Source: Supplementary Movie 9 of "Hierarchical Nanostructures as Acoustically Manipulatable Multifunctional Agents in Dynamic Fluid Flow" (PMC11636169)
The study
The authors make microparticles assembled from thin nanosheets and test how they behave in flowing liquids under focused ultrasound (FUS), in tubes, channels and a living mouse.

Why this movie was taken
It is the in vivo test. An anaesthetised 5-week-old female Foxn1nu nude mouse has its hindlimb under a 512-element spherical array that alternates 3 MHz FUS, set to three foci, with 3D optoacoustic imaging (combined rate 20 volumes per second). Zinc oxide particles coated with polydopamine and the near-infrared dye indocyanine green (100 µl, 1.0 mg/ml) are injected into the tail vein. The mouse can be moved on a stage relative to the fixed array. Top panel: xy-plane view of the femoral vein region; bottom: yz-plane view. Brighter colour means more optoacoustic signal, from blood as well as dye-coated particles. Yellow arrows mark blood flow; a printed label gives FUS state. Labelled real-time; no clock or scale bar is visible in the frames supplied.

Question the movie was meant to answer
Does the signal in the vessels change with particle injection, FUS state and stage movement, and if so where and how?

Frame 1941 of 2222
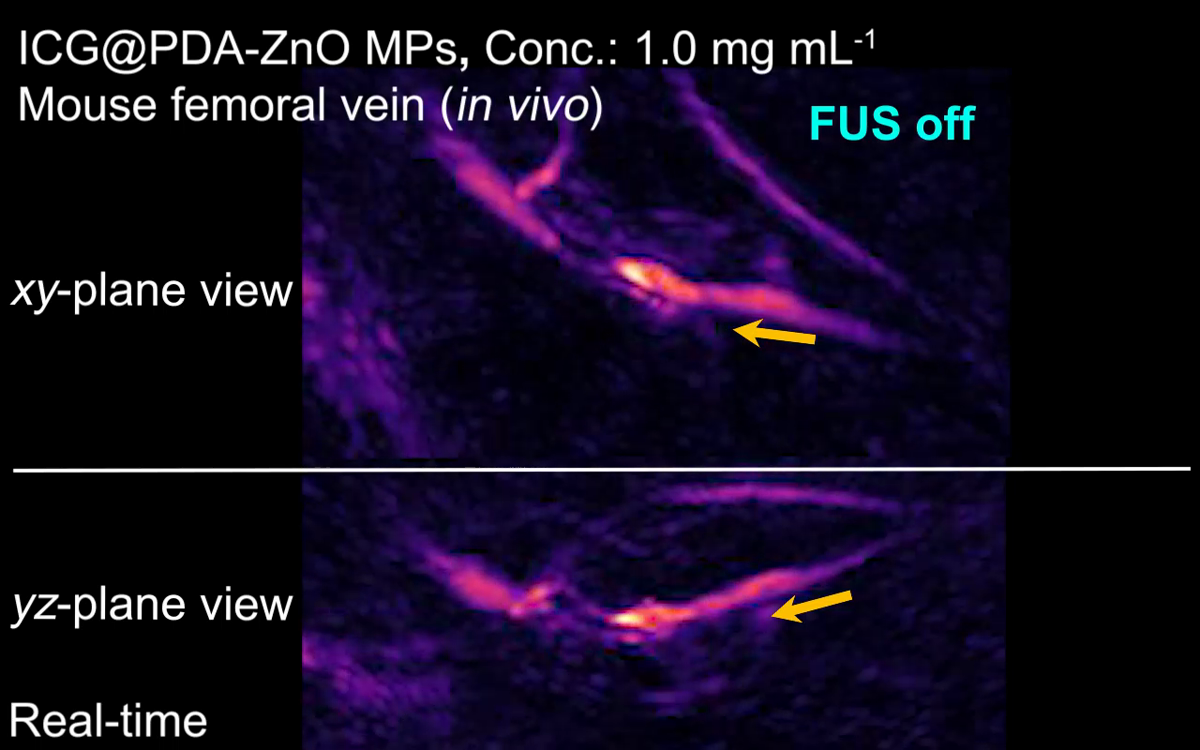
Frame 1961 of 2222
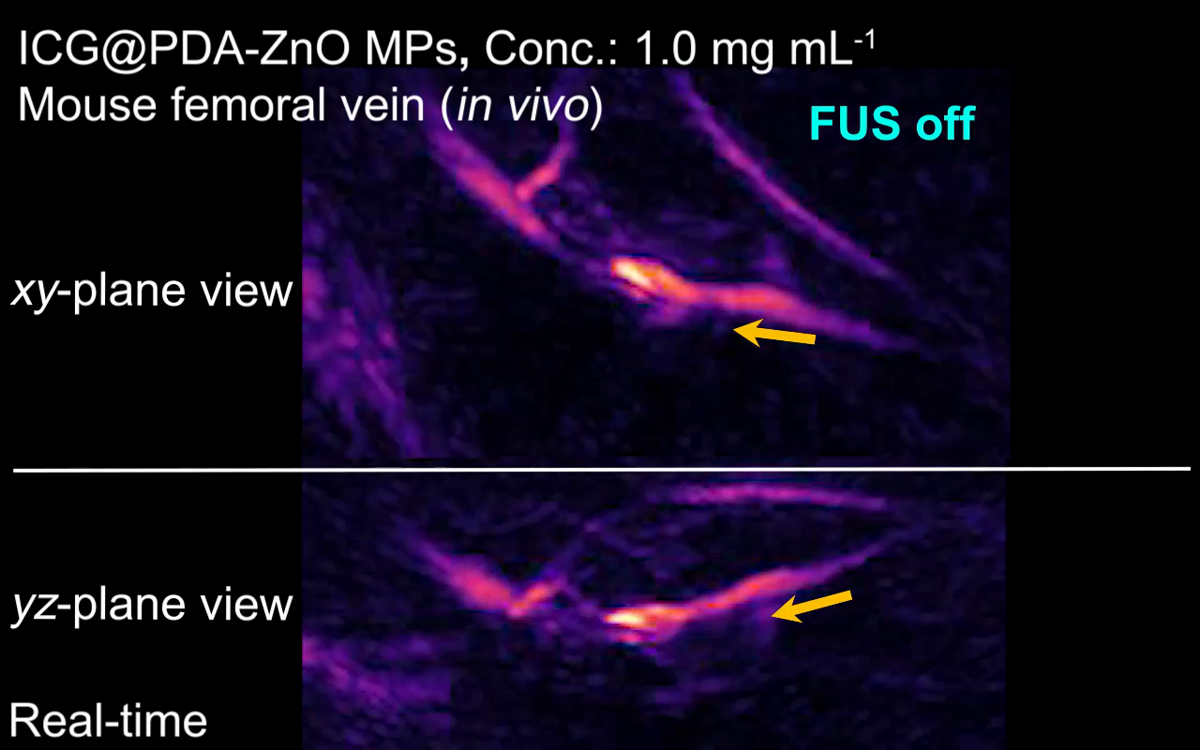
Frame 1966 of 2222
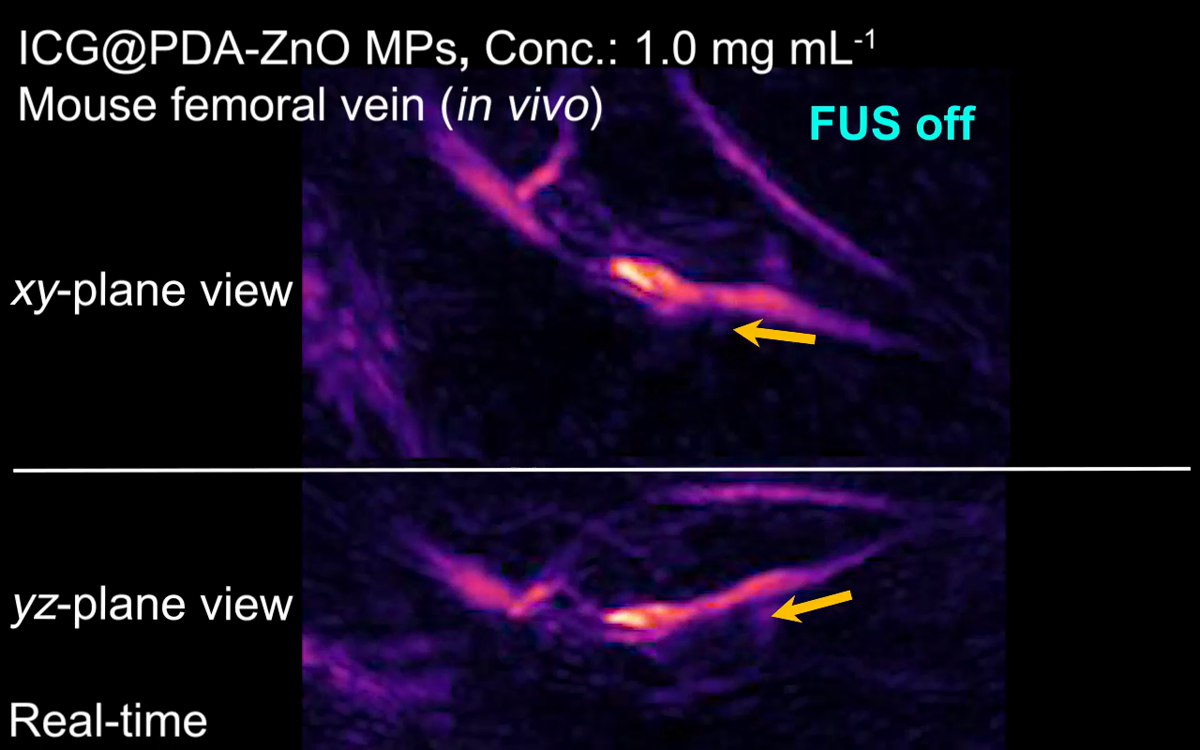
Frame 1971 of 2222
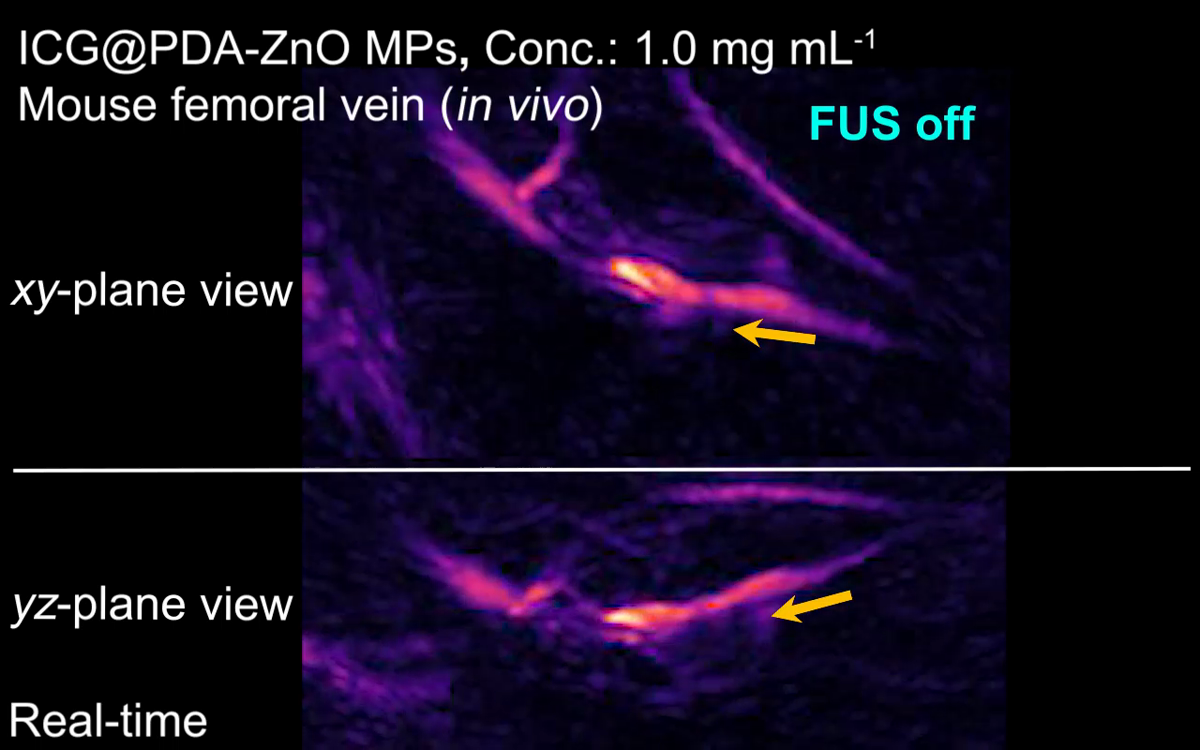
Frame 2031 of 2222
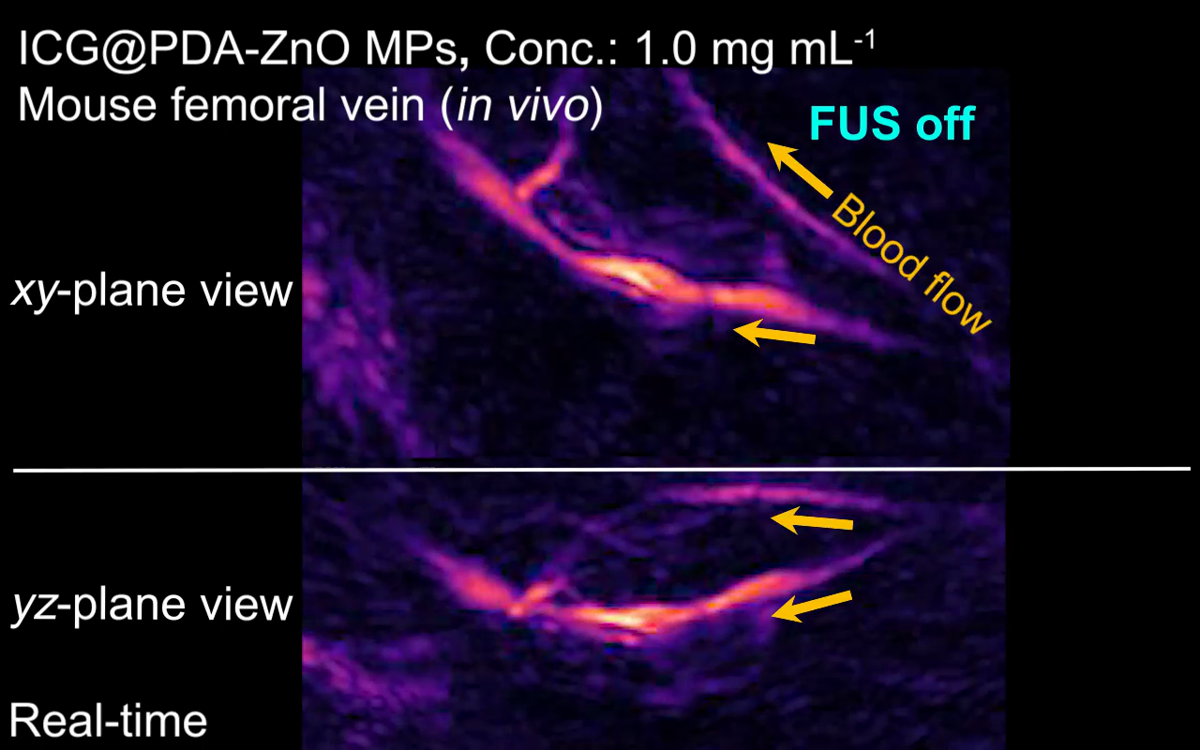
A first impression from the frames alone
After ultrasound is labelled off, the vein empties of signal downstream of a bright front, then refills slowly from upstream. Frames: the stretch below the clump darkens (1840-1967) while the vein upstream becomes smooth and continuous. The clump then looks like the bright leading end of that column, creeps toward the junction, and the vein is unbroken by 2030. Known: flowing blood should fill the lumen with haemoglobin within a moment of release, so a dark stretch lasting tens of frames is unexpected. Inference: a loosely packed plug of particles or red cells rolling along the wall, plasma-rich fluid ahead of it, a narrowed segment (spasm) reopening from upstream, or a cooling/sound-speed effect. The notes mostly treat clump and gap as separate features; one advancing refill front may explain both. Signal beyond the gap could be fed by the tributary, so it does not prove flow through the gap.

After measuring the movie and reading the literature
Vein empties, then slowly refills, after ultrasound label
In one movie of one mouse, a stretch of leg vein loses most of its signal after the "FUS off" label for roughly 200 frames (3 to 4 s) and is then refilled by a slow edge moving with the blood, which suggests that blood there was creeping; whether switching off the ultrasound caused it is not shown.

What is missing comes first. The movie has no flow measurement, no independent record of when the ultrasound stopped, and no particle-free switch-off of this vein. The cause is untested, and the result is one event in one mouse.

The first reader saw the femoral vein go dark downstream of a bright mass after "FUS off", then fill slowly from upstream. A kymograph along the vein, registered to the tributary junction, confirms it. Mean signal in the stretch falls from 92 to 33 and recovers by frame 2053. Other vessels do not dim in step, and the yz panel agrees.

The bright clump does not travel. Its peak stays near the vein's brightest point before injection; only its downstream edge advances, at 0.1 to 0.5 px per frame. Fragments cross the dark stretch downstream in 6 of 6 windows, at 1.0 to 1.2 px per frame in five of them. So the stretch is not blocked. On an inferred scale, the edge moves at a fraction of a millimetre per second and fragments at about 1 mm/s, against the 16 mm/s the paper cites.

The reading I favour, at about 50%, is that slow venous flow carried a dense column of red cells and particles onward after release, behind cell-poor fluid. The gap's composition is inferred.

Several measurements speak against switch-off as the cause. The same stretch filled slowly at frames 169-401, before any label. A gap opened with FUS on, frames 1220-1450. Fragments moved at 0.8 to 1.0 px per frame in two FUS-on windows, so their speed does not visibly change at the label. The bands turn downstream at frames 1753-1777, but the leg slides sideways from the same moment, and the two cannot be separated. Banding contrast drops only after about frame 1893.

It repeats in 0 of 2 other movies. In S8 the hole fills in place, starting before its own off label; in S7 no dark phase is seen, though pumped tubes are not a matched control.

The paper says stagnant particles flow on after release and signal rises. Fig 5d and Fig S28 jump from 22.2 s to 31.2 s, skipping the dark phase; Fig S26 shows only the setup. The nearest known result is reversible slowing by trapped microbubbles in mouse brain vessels. What is left as new is one seconds-long emptying and slow refill: a caution about the true flow speed during trapping, not a demonstrated effect of release.

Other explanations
1. Label mistimed, foci still partly on, or leg sliding off the foci (about 25%). For: S8 labels are 25-30 frames off; banding contrast stays 0.14-0.15 until 1893 and reaches 0.06 only at 2021; leg shift and band motion start together within the 12-frame sampling; a gap also occurs with FUS on. Against: bands leave their positions in both array and vein coordinates. Not excluded.
2. Spontaneously intermittent venous flow (anaesthesia, leg pressure), unrelated to FUS (about 15%). For: pre-label fill, FUS-on gap, fragments with FUS on. Against: onset near the label, in one event.
3. Narrowed or spastic segment reopening (about 5%). For: edge slows near s 190. Against: fragments cross throughout. Lumen width not resolved.
4. Cooling, sound-speed, projection or display effect (about 5%). Against: moving fragments, both panels agree, other vessels do not dim in step. A fixed illumination or sound profile does explain the fixed bright peak.
Total with the main reading: 100%.

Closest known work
Nearest: PMC10514062 (opened at passages). Microbubble swarms in mouse brain vessels; flow fell suddenly with accumulation in about 3% of vessels and recovered completely when sound stopped. Same: trapped agents slow flow reversibly. Left as new here: a seconds-long empty stretch and slow refill edge after the off label in a femoral vein, 1 event.
PMC11636169 (source, opened): same event; stagnant particles flow on; omits dark phase and edge.
PMC10244463 (opened at passages): bacterial clusters quickly dispersed by flow when sound stopped; no gap described in the passages.
PMC8956268 (opened at passages): bubble clusters persist about 30 s after sound off; red cells hardly affected.
PMC10658455, PMC7354944: found, not opened.

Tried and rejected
Display gain: other vessels do not dim in step. Single-projection loss: yz agrees. Drift: removed by template tracking, gap remains. Creeping clump: peak fixed, only the edge moves. Fragments as noise: 6 shuffles of one window first, then 60 shuffles in each of 25 windows; windows 181-581, before the FUS-on label, show none (p 0.21-0.92). One FUS-on window (1481) also passes with v = -0.2, during stage movement, so the test responds to stage motion too. Leg shift as a separable cause: could not be separated in time from the band motion. Array-fixed dark stripe before the FUS-on label: ambiguous, not relied on. Checks failed on memory and were redone.

